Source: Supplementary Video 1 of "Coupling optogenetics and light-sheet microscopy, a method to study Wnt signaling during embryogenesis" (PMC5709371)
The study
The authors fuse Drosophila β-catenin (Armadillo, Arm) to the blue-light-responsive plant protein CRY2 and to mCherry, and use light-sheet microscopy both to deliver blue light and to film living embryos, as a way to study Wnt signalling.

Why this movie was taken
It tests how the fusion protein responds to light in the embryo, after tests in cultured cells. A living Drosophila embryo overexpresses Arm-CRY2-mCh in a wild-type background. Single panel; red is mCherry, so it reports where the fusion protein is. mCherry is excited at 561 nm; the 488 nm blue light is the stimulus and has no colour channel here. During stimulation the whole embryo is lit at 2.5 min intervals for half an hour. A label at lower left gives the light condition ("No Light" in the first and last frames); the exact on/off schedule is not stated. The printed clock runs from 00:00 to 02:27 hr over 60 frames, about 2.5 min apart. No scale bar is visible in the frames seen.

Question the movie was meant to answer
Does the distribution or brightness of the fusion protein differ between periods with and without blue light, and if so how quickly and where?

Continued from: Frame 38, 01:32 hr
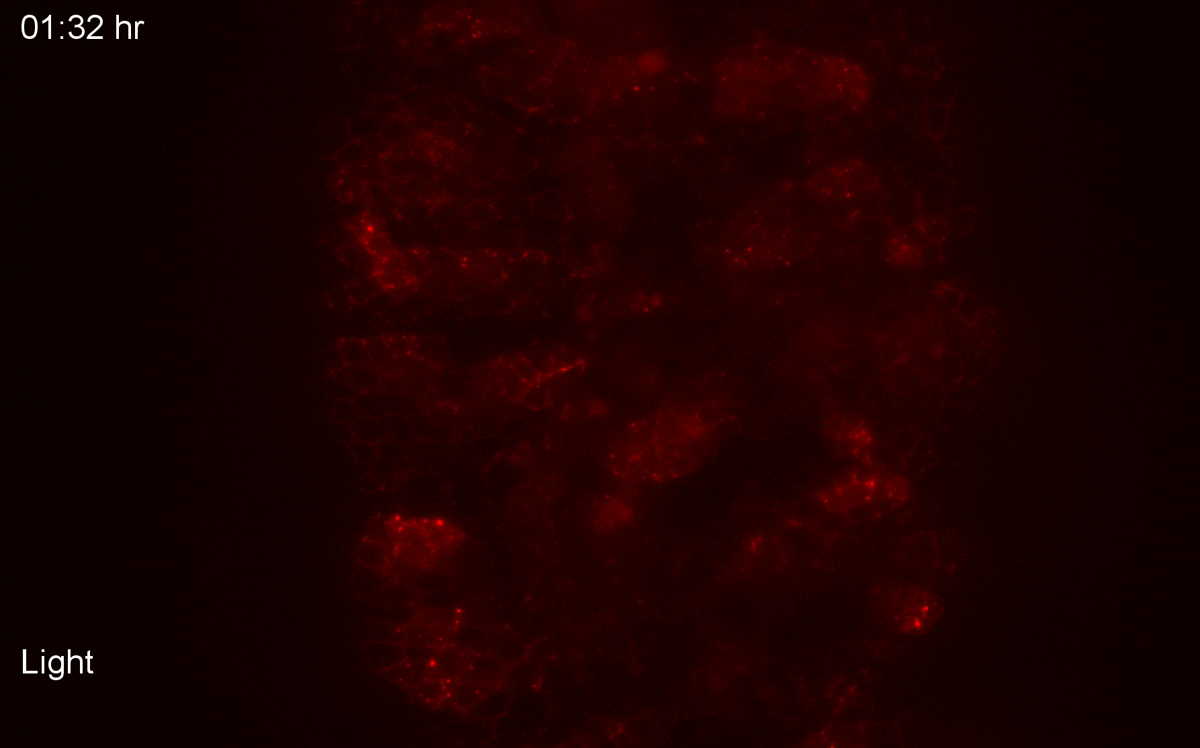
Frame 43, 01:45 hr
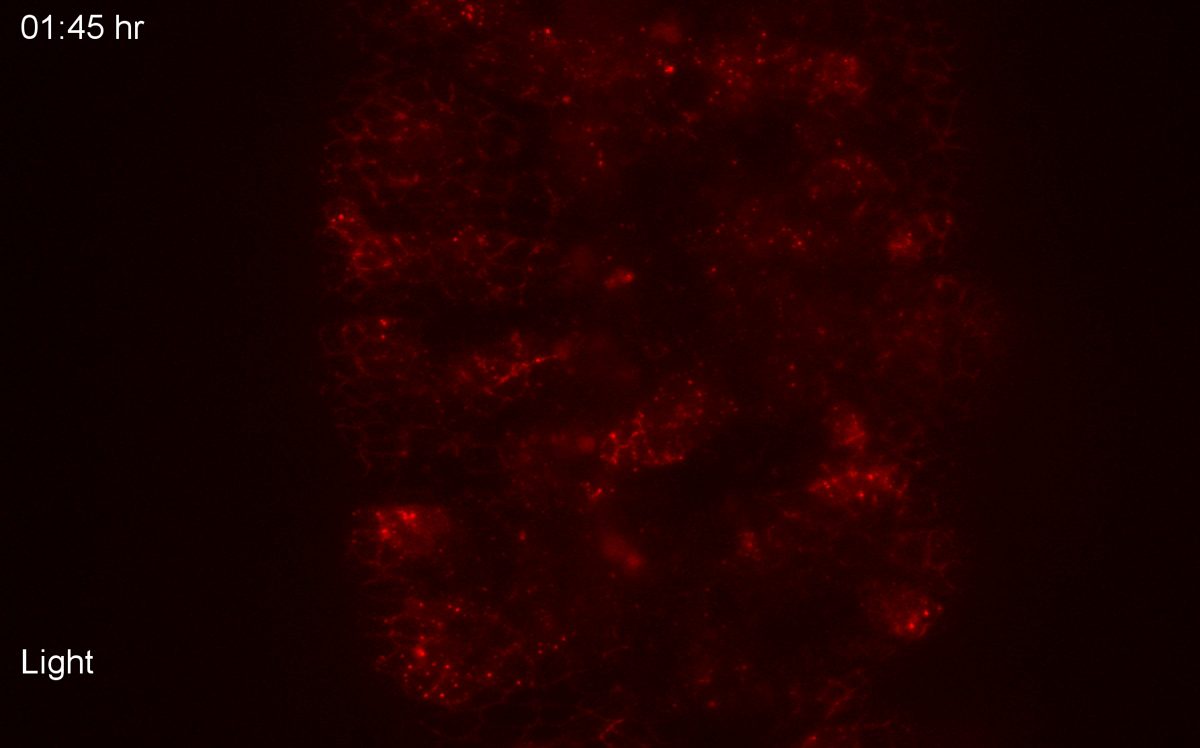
Armadillo clustering builds again under the second bout of blue light, so the CRY2 switch is now repeating its full response and not just flickering on. In the central patch, small spots in haze at 01:32 become bright, branched chains of puncta by 01:40. These persist to 01:45 with darker gaps between them, consistent with assemblies continuing to draw in diffuse fusion. The bright flank group and the broad group at the leading end also change from mostly hazy to densely speckled, and puncta across the embryo double from 01:32.

Much of the gain follows cell outlines: lateral nets sharpen and beads lie along them. Clusters may be assembling on junctional Armadillo, or CRY2 may be pulling free fusion onto junctions, but steadier focus could sharpen the same lines.

Most groups shift only slightly, while a blurred, rounded pair near the midline slides toward the leading end after about 01:37, against the slight drift of the epithelium beside it. It therefore probably lies in a different layer and may be motile cells, perhaps hemocytes, in which blur could hide clusters. Nuclear gain remains unresolved.

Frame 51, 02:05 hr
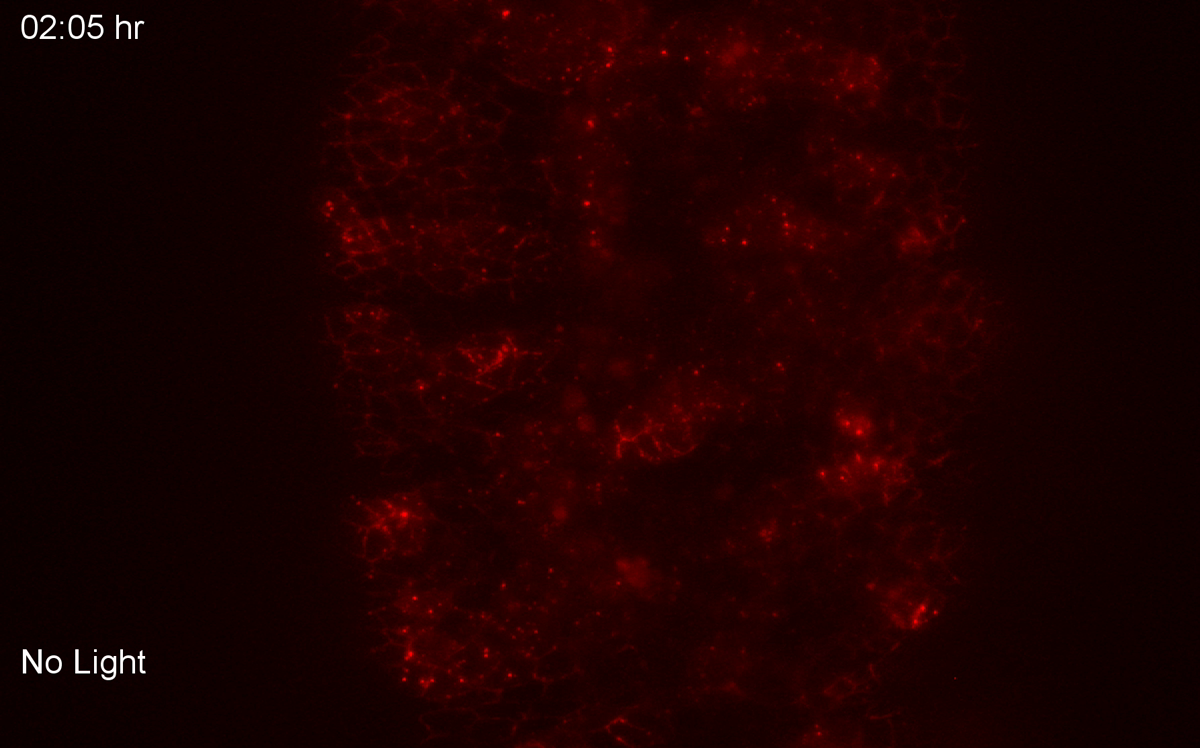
Armadillo holds its clusters through the end of the second light bout while becoming more ordered along cell borders, and early dispersal has begun in the dark. In the central patch, the beaded chains give way by 01:52 to short, roughly parallel lines between neighbouring cells, which persist past 01:57. A flank group likewise trades some haze for clear outlines. CRY2 may be concentrating fusion at adherens junctions, where cadherin could anchor it, though cells reaching better focus could sharpen the same lines.

After the No Light label appears at 02:00, clusters do not vanish at once: the central patch still carries puncta at 02:02, and the embryo-wide number is unchanged, but by 02:05 its far lobe is hazier with fewer spots and losses outweigh gains across the tissue. Its border lines remain, as do many lateral nets, again suggesting a junctional pool that outlasts CRY2 clustering.

A row of puncta emerges along the midline from about 01:52 and stays bright in darkness; these are probably midline cells entering the sheet, so their clusters' age is unknown. Nuclear gain remains unresolved.

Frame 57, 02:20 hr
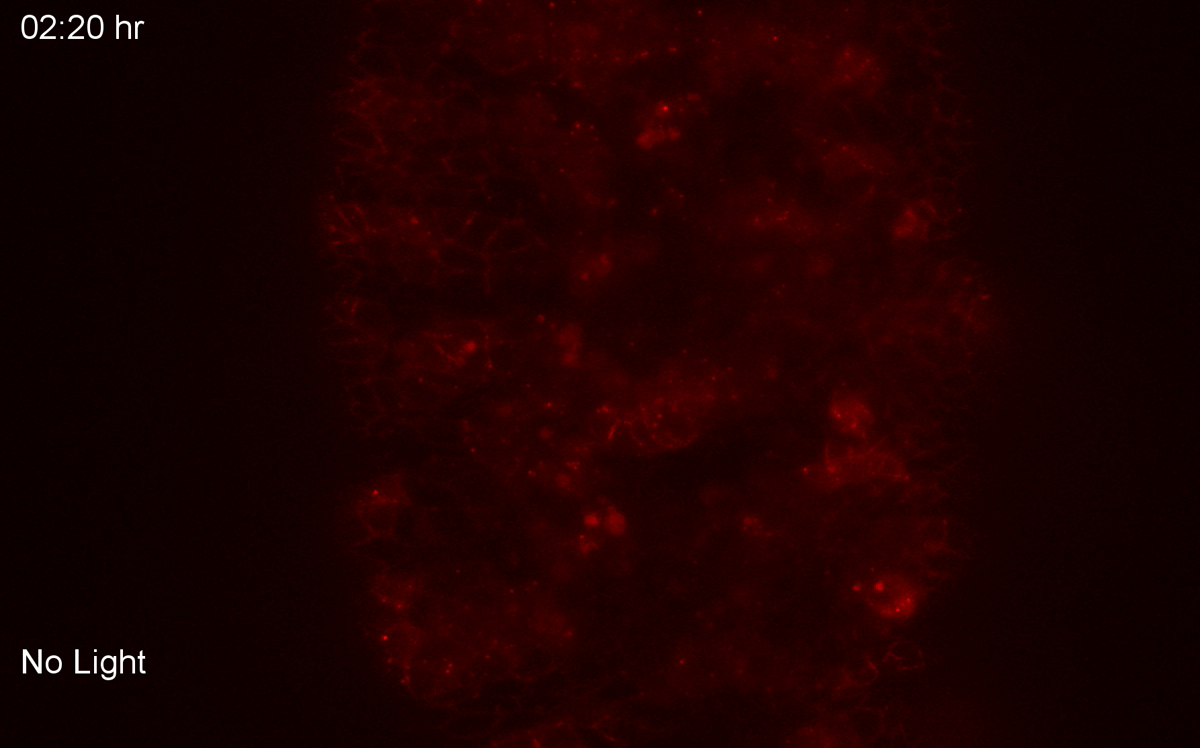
Armadillo clusters dissolve again in darkness, so the light response has now reversed twice, on a similar timescale of about 15 to 20 minutes. Both flanks lose many puncta by 02:12 and most by 02:20, and the central patch turns hazier with fainter lines, consistent with CRY2 reverting and releasing the fusion. The midline row also largely fades by 02:17, so those puncta were probably light-induced clusters too, unless the cells left the sheet. A few spots persist in flank groups, perhaps slow-clearing assemblies or aggregates.

Border lines dim as well, in the central patch, the branched group beside the midline and the lateral nets. The junctional pool therefore looks less light-independent than I suggested at 02:05, although bleaching, degradation or focus could contribute.

Near the midline, a blurred mass moves past nearly stationary epithelium and resolves into rounded bodies. They may be migrating hemocytes in a deeper layer, but without a marker that is a guess. Nuclear gain remains unresolved.

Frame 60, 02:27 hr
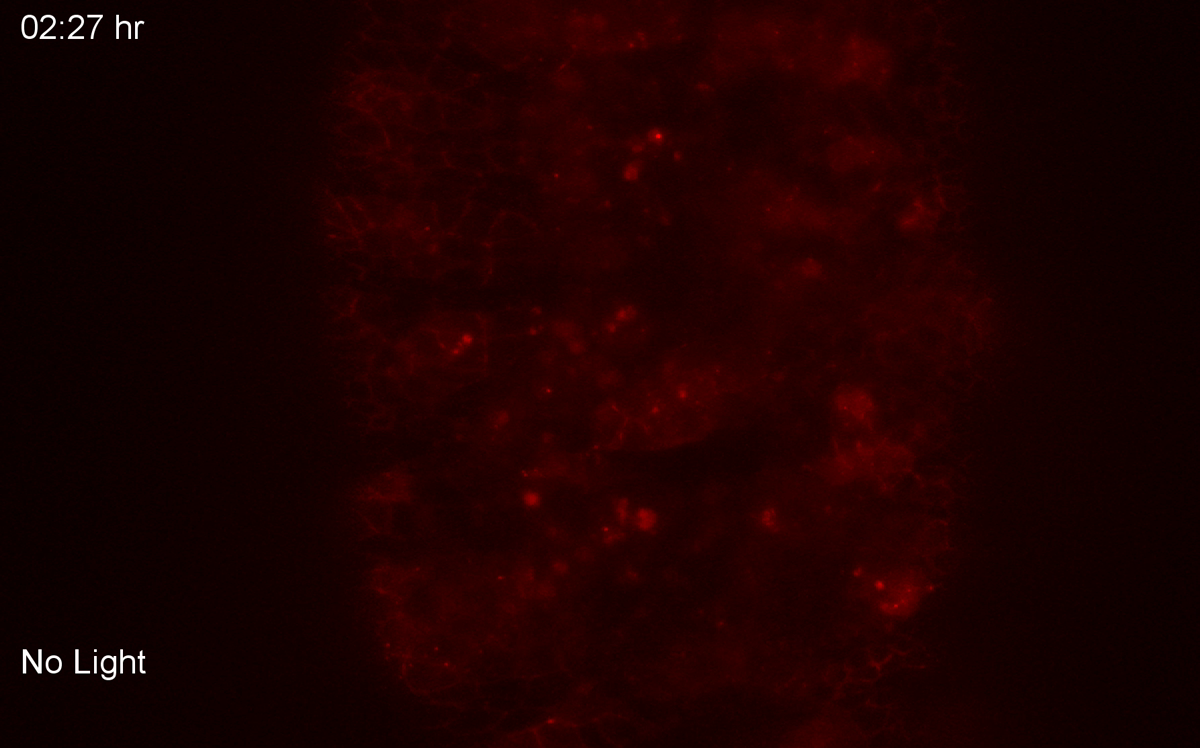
Armadillo keeps dispersing through the end of this dark period: about two-fifths of the puncta present at 02:20 are gone by 02:27, and the number has not clearly levelled off, so the second reversal is far advanced but may not be complete. Small puncta thin out across both flanks while diffuse signal and faint lateral nets remain, consistent with CRY2 releasing the fusion while a junctional pool survives. The branched group near the midline loses fine spots but keeps a smooth border.

The rounded bodies near the midline now clearly move independently of the epithelium: one group advances along the axis, another shifts quickly and then slows, and a pair moves sideways. This strengthens the hemocyte guess: in other embryos hemocytes migrate along the ventral midline between epidermis and nerve cord [PMC2830251], and they carry engulfed apoptotic cells [PMC7428013]. Their brightness in darkness may reflect engulfed mCherry-containing debris rather than CRY2 clusters, and two rounder spots appearing over the branched group could be similar bodies.

Overall, clustering turns on within minutes and reverses over tens of minutes, twice. Nuclear entry and Wnt output remain untested here.

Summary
Armadillo links cadherin to the cytoskeleton at junctions, and its free pool carries Wnt signals. Here CRY2 makes that protein's clustering light-dependent. In darkness from 00:00 to 00:27, fusion sat in haze, fine outlines probably at junctions, and puncta that fell by more than half by 00:15 and then levelled off. Meanwhile the tissue shortened along the axis by about 4 to 5% and widened by 2 to 3% per interval, as germ-band retraction would, with some rolling. Under blue light from 00:30, puncta appeared across many cell groups by 00:32, brightened to about 00:47 and went on multiplying until 01:00, consistent with CRY2 assemblies gathering existing fusion. After light stopped at 01:00, about half of the new puncta were gone by 01:14 and most by 01:25, although some spots remained. A second bout from 01:30 restored puncta by 01:32 and built beaded chains and sharper borders by 01:45. In the dark again from 02:00, half had dispersed by about 02:15, and loss continued to 02:27. Lengthwise movement slowed abruptly between 00:27 and 00:30, before puncta appeared, so clustering is unlikely to have caused it, but only an unstimulated embryo could exclude an effect of light.

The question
Yes for distribution: the movie answers this clearly. Armadillo moves from haze into puncta within about one 2.5 min interval (about 130 puncta at 00:30 against 324 at 00:32; 206 at 01:30 against 327 at 01:32), on both flanks and in the central patch, reaching about 850 and 740. It disperses with a half-time of about 15 minutes both times. Repetition makes focus change alone unlikely. Brightness changes far less: mean tissue signal above background rises by only about 5 to 10% in light and partly falls back, so spots brighten mainly by concentration; moving tissue prevents reading more into that. Junctional gain is suggestive. Nuclear entry and Wnt output are not answered, and no CRY2-free control is shown in this movie.

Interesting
First, puncta were plentiful at 00:00 and fell by more than half by 00:15, before any stimulus, in cells followed as they moved and with total signal level. Clusters left from light during mounting could be dissolving, since the timescale resembles both later reversals. My confidence in the decline is high, in its cause moderate. Mounting embryos under far-red light and imaging whole volumes would test it.

Second, during the second bout, beads and lines gathered along cell borders, then dimmed in darkness. CRY2 may recruit free Armadillo to junctional Armadillo, which could alter adhesion or deplete the signalling pool. My confidence is low to moderate. E-cadherin co-imaging, a cadherin-binding mutant and CRY2-mCherry alone would help, as would a Wnt reporter.

Third, rounded bright bodies moved independently of the epithelium near the midline, already by about 01:37 to 01:52 and more clearly after 02:12. They may be hemocytes, which in other embryos travel along the ventral midline [PMC2830251] and carry engulfed dying cells [PMC7428013], here perhaps with engulfed fusion. I am confident of the movement, but not the identity. A hemocyte marker with a cell-death reporter, and an unstimulated embryo, would test this.

